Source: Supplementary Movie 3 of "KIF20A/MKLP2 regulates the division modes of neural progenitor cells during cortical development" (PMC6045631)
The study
The authors ask whether the mitotic kinesin KIF20A, which binds the G-protein regulator RGS3, influences what the daughters of dividing mouse cortical neural progenitor cells become. They reduce KIF20A with short hairpin RNAs (shKif20a) and compare with a scrambled control.

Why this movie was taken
It is one of a set following single progenitors in culture. Cells were dissociated from embryonic day 13.5 cortices of Dcx-mRFP reporter mice and infected for 24 h with lentivirus carrying control shRNA or shKif20a; the movie legend does not say which was used here (the matching figure suggests shKif20a). Grey is phase contrast. Red is mRFP under the doublecortin (Dcx) promoter, which reports an emerging neuronal fate. The virus also carries GFP, marking shRNA-expressing cells, but that channel is in a companion movie, not here. Single cropped panel; images every 12 min, no printed clock or scale bar.

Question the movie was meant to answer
What does a followed progenitor do over time, and do it or any daughters switch on the red reporter, and when?

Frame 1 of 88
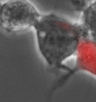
The cell in the middle of this small cluster, probably the progenitor being followed, is in interphase and has not clearly turned on the neuronal programme. It is spread on the substrate, with a broad, phase-dark body, darker spots that are probably nucleoli, and one phase-bright vacuole or droplet; it is not rounded up as a mitotic cell would be.

In the E13.5 cortex, progenitors either renew themselves or make neurons, and a division can give two progenitors, one of each, or two neurons. Newborn neurons switch on doublecortin, a microtubule-binding protein that supports migration and process growth, so Dcx-promoter mRFP reports that commitment, with a lag while the protein is made and matures. KIF20A works late in mitosis, at the central spindle and in cytokinesis; the experiment asks whether its loss, perhaps through RGS3, changes what the daughters become.

The adjoining cell is already strongly mRFP-positive, so it has probably begun neuronal differentiation and serves as an internal reference. The weak mRFP strip along the central cell's margin is this neighbour's process lying across, because it runs on past the progenitor; the thin process leaving the cluster also carries mRFP in the companion GFP/RFP recording, so it is probably the neighbour's too. That recording shows the central cell filled with GFP, so it does express an shRNA vector, but not whether the hairpin is control or shKif20a.

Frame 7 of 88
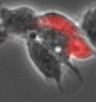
The progenitor has divided, and its two daughters are already spreading, with no convincing mRFP of their own. It drew in its edges and rounded up by about 36-48 min, as cells do when they stiffen their cortex and loosen adhesion for mitosis. By 60 min two bodies lay side by side across a pale boundary, so anaphase and furrowing fell largely within one or two 12-min intervals. If this cell carries shKif20a, the knockdown did not block cleavage; phase contrast cannot show whether the final bridge has been cut.

By 72 min the outer daughter has elongated and put out a tapering process; a second process probably belongs to its sister. Process growth this early does not show fate, since progenitors also make processes.

The mRFP-positive neighbour has stretched over the inner daughter, its signal thickening along the strip seen earlier. This supports reading that strip as its process, into which its cell body is probably moving. Reporter overlapping the daughter's edge is therefore best assigned to the neighbour.

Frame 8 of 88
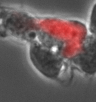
The mRFP-positive neighbour is moving its cell body forward, as the last note predicted. At 72 min its rounded soma, with a nucleus-like outline and darker spots, sat at the far end. By 84 min the bulk of the labelled cytoplasm fills the former strip, and the old soma site has shrunk to a hooked, trailing lobe. This resembles the nuclear translocation of migrating neurons, in which microtubule motors and actomyosin move the nucleus into the leading process, although the nucleus is not labelled here. Faint mRFP now reaches farther over the unlabelled cell ahead, probably as a thin leading process, though weak expression in that cell is possible.

The outer daughter has lost its tapering process and has a smoother, rounder edge, while the other thin process has bent and shortened. These protrusions are therefore exploratory and reversible, not yet stable neurites. A separate unlabelled cell has moved in against the cluster. Neither daughter shows mRFP of its own, so fate remains open.

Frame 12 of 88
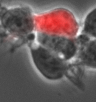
The mRFP-positive neighbour has finished one migratory step and slowed. Its hooked trailing lobe collapsed within 12 min, probably through actomyosin contraction and release of rear adhesions, but a thin trailing process stayed behind. That process falls below what is displayed here, yet the companion GFP/RFP recording shows it still running from the soma to the cells on the far side. The neighbour is therefore bipolar, anchored at both ends. Its soma then became compact and only crept forward, as in the step-and-pause movement of migrating neurons. Faint mRFP across the unlabelled cell ahead keeps shifting instead of filling it, and a weak patch now lies beyond that cell. This favours a leading process over weak expression there.

The withdrawn lobe exposes the inner daughter, now clearly separated from its sister by a pale boundary, with the bright droplet on its side. At the daughters' free end, a spike at 120 min has given way to a ribbed fan by 132 min, resembling a lamellipodium or growth cone with actin bundles; its owner is unclear.

Roughly 70-80 min after division, neither daughter shows its own mRFP. Given the reporter's lag, this does not exclude neuronal commitment.

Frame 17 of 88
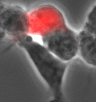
The two daughters are diverging in shape: the outer one is becoming polarised while its sister rounds up. By 144 min the ribbed fan had withdrawn, and by 156 min the outer daughter had pushed a blunt protrusion from that same end, so the fan was probably its own. A branched process followed by 168 min. By 192 min the soma tapers into a thick process leaving the field, with its opposite end stretched toward the unlabelled cell. Actin-driven spreading, then microtubule entry, probably builds this axis, but progenitors can also become bipolar, so it does not show fate.

The sisters now meet less closely as a pale cleft lengthens between them, though this cannot establish abscission.

The mRFP-positive neighbour has taken another forward step, mostly between 168 and 180 min, uncovering more of the inner daughter and leaving a faint tail across it. About 2-2.5 h after division, neither daughter shows its own mRFP.

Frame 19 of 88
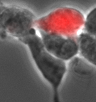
The mRFP-positive neighbour has reversed its soma, so its migration is not committed to one direction. It compacted at 204 min, then within 12 min moved its soma back over the inner daughter toward the cells on the far side, leaving a taper pointing at the unlabelled cell it had been approaching. It probably did so by shuttling along processes it kept at both ends: the companion GFP/RFP recording shows its thin process to the far-side cells throughout, and mRFP still spread over the unlabelled cell after the retreat. The fading seen here over that cell is thus a thinned process, not a lost one. Which end contracts probably decides where the soma goes.

The outer daughter has narrowed its long process into a thin, neurite-like shaft, while its body has thinned toward the unlabelled cell and bulged near the shaft's base, so its axis is sharpening. The inner daughter's rounding did not last: it has lengthened along its sister, with a clear nucleus-like outline. A thin lamella nearby has no clear owner. About 2.6 h after division, neither daughter shows its own mRFP.

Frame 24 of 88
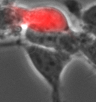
The outer daughter has given up one end of its axis and kept the other. It stayed stretched to the unlabelled cell until 240 min, briefly bearing fine lateral protrusions, then pulled that end in. By 264 min it was an ovoid soma with one persistent process. Rear contraction and loss of adhesion probably drove this. A single process kept for over an hour suits an early neurite, but a progenitor could also hold one.

The inner daughter extended into the space its sister left, and by 276 min it lies elongated beneath the mRFP-positive neighbour.

That neighbour's reversal was temporary. Its soma held position while its taper thickened again, forking over the unlabelled cell by 264 min. The soma then advanced toward it within 12 min, so the leading process again moved before the body. Its thin process to the far-side cells is still attached in the companion GFP/RFP recording, so the soma is moving between two held ends. The shifting fork again argues that the mRFP over the unlabelled cell is a process.

About 3.6 h after division, neither daughter shows its own mRFP above the display level.

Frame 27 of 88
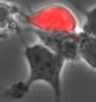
The outer daughter has put out a second process, so its single-process shape was only temporary. Fine spikes appeared beside the base of its persistent shaft at 288 min. By 300 min a tapering branch there ended in a dark, ruffled tip, which compacted by 312 min. This fits a filopodia-to-growth-cone sequence, with actin probing first and microtubules probably following. The original shaft stays, but two processes weaken my case for an early neurite. This end also reached toward the unlabelled cell at 300 min, then mostly withdrew to a thin strand.

The inner daughter has pulled back its end near that cell and shifted toward the cells on the far side, opening a wider gap between the sisters.

The mRFP-positive neighbour pressed against the unlabelled cell until 300 min, then swung back within 12 min, leaving a thin taper. The mRFP over that cell faded again, so the neighbour is shuttling, not migrating steadily. About 4.2 h after division, neither daughter shows its own mRFP.

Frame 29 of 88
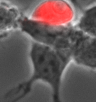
The outer daughter is remodelling its new process while keeping both outgrowth sites. The compacted, ruffled tip became a thin shaft with a swelling by 324 min, then split into two slender branches by 336 min. This is probably a growth cone dividing, with actin-rich edges separating and microtubules perhaps entering both, though progenitors also branch. The older shaft persists, and the last strand toward the unlabelled cell has gone. Several fine straight spikes appeared between the daughter and the far-side cells at 324 min and vanished within 12 min. They carry GFP in the companion recording and spring from the daughters' border, so probably belong to one of the sisters.

The inner daughter has spread back toward the unlabelled cell, again closing much of the gap to its sister. She is probably already making a little reporter: the companion RFP, displayed without this movie's cut-off, fills her outline at about twice her sister's level relative to GFP. Scatter from the neighbour makes its exact start uncertain, and here only a weak edge shows.

The mRFP-positive neighbour drew out a broad taper at 324 min, then lost it and became a compact oval. Its long-held process to the far-side cells separated from the soma in the same interval, so it has probably let go at both ends. About 4.6 h after division, the outer daughter shows no mRFP.

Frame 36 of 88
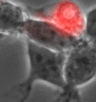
The inner daughter has switched on the Dcx reporter far enough to be seen here. Weak mRFP appears within her body by 384 min, is clearer at 396 min, and by 420 min covers most of the cell instead of only the edge beside the mRFP-positive neighbour. It stays with her as she is crowded by an adjoining cell and then re-elongates, which favours cytoplasmic expression over a shifting process. In the companion recording the mRFP keeps to her GFP-filled outline and, relative to GFP, is by now about three times her sister's, so a thin sheet from the neighbour is unlikely. Visible onset is roughly 5.5 h after division; promoter activation came earlier.

The outer daughter shows no mRFP, so the sisters may differ in fate or only in timing. She has broadened, and the two slender branches have reduced to one, so that growth-cone split did not last. A granular cell now presses against her, with branched processes at their junction whose owner is unclear.

The neighbour has rounded its soma and re-extended a taper along the inner daughter.

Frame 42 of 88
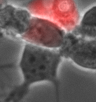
The inner daughter is now expressing the Dcx reporter herself, so she has probably entered the neuronal programme. Her mRFP, still patchy at 432 min, fills the cell from 444 min and by 492 min is stronger and stops at her own outline. It keeps this match while she shortens from an elongated shape into an ovoid and the bright neighbour's soma shifts off her. Overlap or stray light should have weakened with that retreat, so my earlier alternatives now look unlikely. The slow gain fits mRFP accumulating and maturing.

The outer daughter remains without mRFP about 7.2 h after division, although she was the first to grow long processes, so outgrowth did not predict reporter onset. The sisters may differ in fate, or she may simply lag.

As the granular cell withdraws, a thin straight process remains on that side, probably the outer daughter's own. Her other process first carried a ruffled, growth-cone-like tip; a broad sheet spread there by 480 min, then withdrew within 12 min, leaving a thick process and a fine side strand.

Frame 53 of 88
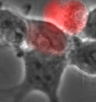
The sisters are growing further apart in state: the inner daughter keeps accumulating Dcx-driven mRFP, while the outer one has none detectable about 9.4 h after division. The inner daughter's signal rises slowly and stays within her changing outline. It fills a ruffled edge she pushes against the unlabelled cell at 540 min and leaves with it when she smooths into an oval by 552 min. This strengthens the case for her own expression, although she remains about half as bright as the older neuron-like neighbour, as expected from recent onset.

The outer daughter has spread into a broad, flat body with prominent nucleolus-like spots. Her thin straight side process is gone by 540 min, and the base of her other processes has widened into sheets. Such spreading probably reflects stronger substrate adhesion and suits a continuing progenitor, but delayed differentiation remains possible.

The sisters' bright boundary has faded by 624 min, probably because they are pressing together or overlapping. The neighbour has drawn in its taper and rounded up, again pausing.

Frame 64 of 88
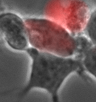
The inner daughter holds her Dcx-reporter state while still testing her shape, and her sister remains without detectable mRFP about 11.6 h after division. An mRFP-bearing strand reached from the inner daughter past the unlabelled cell at 648 min and had mostly gone by 696 min. It carries GFP and mRFP in her own proportion in the companion recording, so it is her process; a fainter taper returns on the same side, so she keeps probing there without holding a stable neurite. She also spread a ruffled edge toward her sister by 732 min, then smoothed into a longer oval by 756 min. Her mRFP moved with her body but barely brightened further, so expression is maintained without evidence of a second surge.

The sisters' boundary returned, blurred and sharpened again, supporting shifting overlap as the reason it had faded.

The outer daughter's sheets have narrowed into distinct arms between concave edges, probably as tension pulls membrane between remaining adhesions. This weakens my link between spreading and continued progenitor identity. The unlabelled cell has smoothed into a compact oval, cause unclear, while the bright neighbour stays paused.

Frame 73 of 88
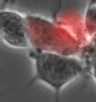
The outer daughter has contracted in bouts rather than steadily. Her broad arms narrowed from 768 min, a brief ruffled extension at 792 min failed, and at 816 min she was suddenly a thick, compact soma; her GFP brightened by about half in the companion recording, as expected if the same cytoplasm became thicker. By 840 min she had flattened again, drawing a pointed end toward the far-side cells, and by 864 min she was ovoid once more. Contraction probably competes with adhesions she has not yet released. Most of her persistent process has thinned to a strand. This could prepare for neuronal polarity or another mitosis, but she is not a mitotic sphere. She shows no detectable mRFP about 13.4 h after division.

The inner daughter maintains her Dcx-reporter state. An mRFP-bearing fringe over her sister's edge at 768 min soon withdrew, so it was probably her own lamella.

The bright neighbour stayed mostly paused, then shifted between 840 and 864 min and now lies against or over the inner daughter. The sudden mRFP peak at that end is probably overlap, being too local and fast for new expression. Signal in a cell on the neighbour's other side may likewise be overlap or its own expression.

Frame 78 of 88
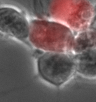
The outer daughter has continued to contract and is now nearly round, still without convincing mRFP of her own about 14.4 h after division. A ribbed, lamella-like sheet along her free side at 876 min soon withdrew. Her side arm then pulled in; a dark ruffled tip flared at the base of her persistent process at 912 min and was gone by 924 min, when that process is barely visible, probably because cortical tension exceeded adhesion. Her smooth outline and darker centre would suit a cell approaching mitosis, but she keeps a pointed base and shows no clear condensed chromosomes, so simple retraction is equally possible. The faint mRFP tint over her at 888-912 min moves with the thickest part of her own body, where her GFP is also brightest in the companion recording, and her mRFP-to-GFP ratio hardly changes. It is therefore mostly her compaction lifting a faint baseline into view, with some spill from her sister, not reporter onset.

The bright neighbour moved off the inner daughter within 12 min, and the mRFP peak vanished with it, confirming overlap. Uncovered, the inner daughter retains mRFP throughout a compact oval, so her Dcx-reporter expression is her own. Unlabelled or weakly labelled cells have crowded in beside both sisters; the weak signal there remains ambiguous.

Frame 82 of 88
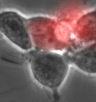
The outer daughter is regrowing a process at her base, so she has not yet detached into a mitotic sphere. Her pointed base carried a small ruffled tip with fine side projections by 948 min, and by 972 min a thick process leaves the field there. Because the process returns where the old one thinned, a retained adhesion or remnant strand probably guided new actin and microtubule growth. This does not rule out an approaching division, since cortical progenitors can keep processes until, or even through, mitosis. She still shows no convincing mRFP about 15.2 h after division; faint signal along her border with her sister at 948 min is probably spill from the sister and soon faded.

The bright neighbour stayed rounded above the cleft between the inner daughter and the adjoining cell until 960 min, then within 12 min pushed a rounded lobe into it, so the new mRFP peak over the inner daughter is probably overlap again. She keeps her own signal elsewhere, now brighter than two hours ago because she is more compact: her GFP has risen with it. The adjoining cell showed weak mRFP throughout its outline before this move, favouring expression of its own.

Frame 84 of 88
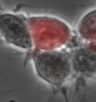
The inner daughter is now uncovered, and her Dcx-reporter expression is plainly her own. The bright neighbour had largely drawn its lobe off her by 984 min and left the field by 996 min, yet mRFP still fills her smooth oval and stops sharply at the unlabelled cell. This confirms overlap behind the last peak. The adjoining cell dims as the neighbour leaves but keeps a weak signal, so much of its earlier brightness was overlap too.

A small, spiky protrusion appears within 12 min where both sisters meet the unlabelled cell. It carries mRFP and GFP in the inner daughter's proportion in the companion recording, more than twice her sister's, so it is probably the inner daughter's process with filopodia.

The outer daughter carries a very faint mRFP tint across her body at 996 min, about 15.6 h after division. Her mRFP relative to GFP has not risen for about two hours and stays near a third of her sister's, so the tint is better explained by a faint baseline in a compact, thick cell than by delayed reporter onset. Her process base has splayed from one thick stem into a thin shaft and side strands, so this outgrowth is still being remodelled.

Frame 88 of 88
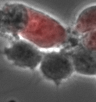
The outer daughter has divided again, so she was a cycling progenitor while her sister took on the neuronal reporter state. She was still spread with a process at 1008 min, rounded within 12 min leaving a thin remnant on the substrate, furrowed by 1032 min, and by 1044 min was two cells with a bright gap between them. She thus kept outgrowths until just before rounding, then released most of her adhesion within one interval. Divisions about 16 h apart are plausible for a cortical progenitor cycle in culture.

Neither granddaughter shows mRFP here. Both carry GFP in the companion recording, and their faint red signal relative to GFP is about a third of the inner daughter's and no higher than their mother's, so her tint did not mark onset. One already has a ruffled edge, the other a short pointed process, but the movie ends before their fates can be read.

The inner daughter keeps her mRFP and briefly extends a taper along the unlabelled cell. The first division thus probably gave one progenitor and one neuron-like cell. If the vector is shKif20a, it blocked neither cleavage; one lineage cannot show whether it biased fate.

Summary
Cortical progenitors must both renew themselves and make neurons, and this lineage apparently did both. The followed progenitor rounded up by about 36-48 min and had divided by 60 min. Both daughters respread, repeatedly extending and withdrawing processes, probably through shifting actin protrusion, adhesion and contraction. The inner daughter showed Dcx-mRFP in this movie from 384-420 min, and faintly from about 324 min in the companion GFP/RFP recording, which lacks this movie's display cut-off. By 444-492 min the reporter filled her own outline, suggesting that she had entered the neuronal programme. Relative to GFP her signal rose until about 650-700 min, then stayed nearly level to the end, without a division; her late brightening came with compaction. The outer daughter had no convincing reporter onset. She contracted in bouts from about 768 min, regrew a process, then rounded at 1020 min, furrowed by 1032 min and was two cells by 1044 min, about 16 h after the first division. An older mRFP-positive neighbour shuttled over the pair; the companion GFP outlines help separate expression from overlap.

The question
The movie answers the question clearly for division and reporter onset, but only partly for fate. The progenitor divided once (two daughters by frame 6, spreading by frame 7). One daughter became mRFP-positive, first visible here in frames 33-36 and convincing by frames 38-42, roughly 5.5-7 h after division. Frames 78 and 84 show her signal without the neighbour over her. The other stayed without convincing mRFP and divided again (frames 86-88); neither granddaughter was positive by the end. The authors' legend calls this a progenitor-neuron division. In their neuron-neuron example, the two sisters became visible about 5 and 8 h after division, so lateness alone could not have excluded the outer daughter; her second mitosis does more. A reporter is not final identity. GFP shows that progenitor, daughters and granddaughters all carried an shRNA vector, but not which one. Kif20a knockout causes early cell-cycle exit and precocious neuronal differentiation in cortex [PMC7446295]; its effect cannot be judged from this one cell.

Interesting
The sister that divided again was the first to grow long processes and kept outgrowths until just before rounding, leaving a thin remnant. Outgrowth may therefore reflect adhesion and cytoskeletal state more than neuronal commitment. I am confident for this cell; live actin and microtubule markers with Sox2, Tbr2 and Tuj1 staining across many lineages would test it. Her faint red signal relative to GFP did double over 16 h, staying about a third of her sister's. Scatter, bleed-through or very weak promoter activity could explain this; separate filter controls would tell.

The daughter who switched on the reporter was the one touched repeatedly by the mRFP-positive neighbour. Newborn neurons express Delta and are believed to keep their neighbours proliferating through Notch [PMC7345741], so simple lateral inhibition predicts the opposite. Inherited differences may have mattered more, or contact was incidental. Confidence is low with one pair; Notch-reporter imaging, isolated pairs and Notch blockade would help.

For its first 5 h the neighbour kept a process at each end and moved its soma back and forth between them, then lost the far-side process and rounded up. The two held ends are clear in the companion recording; why neither won is not. Crowding or missing guidance could prevent lasting polarity. Centrosome and nuclear labelling on patterned tracks, compared with slices, would test this.

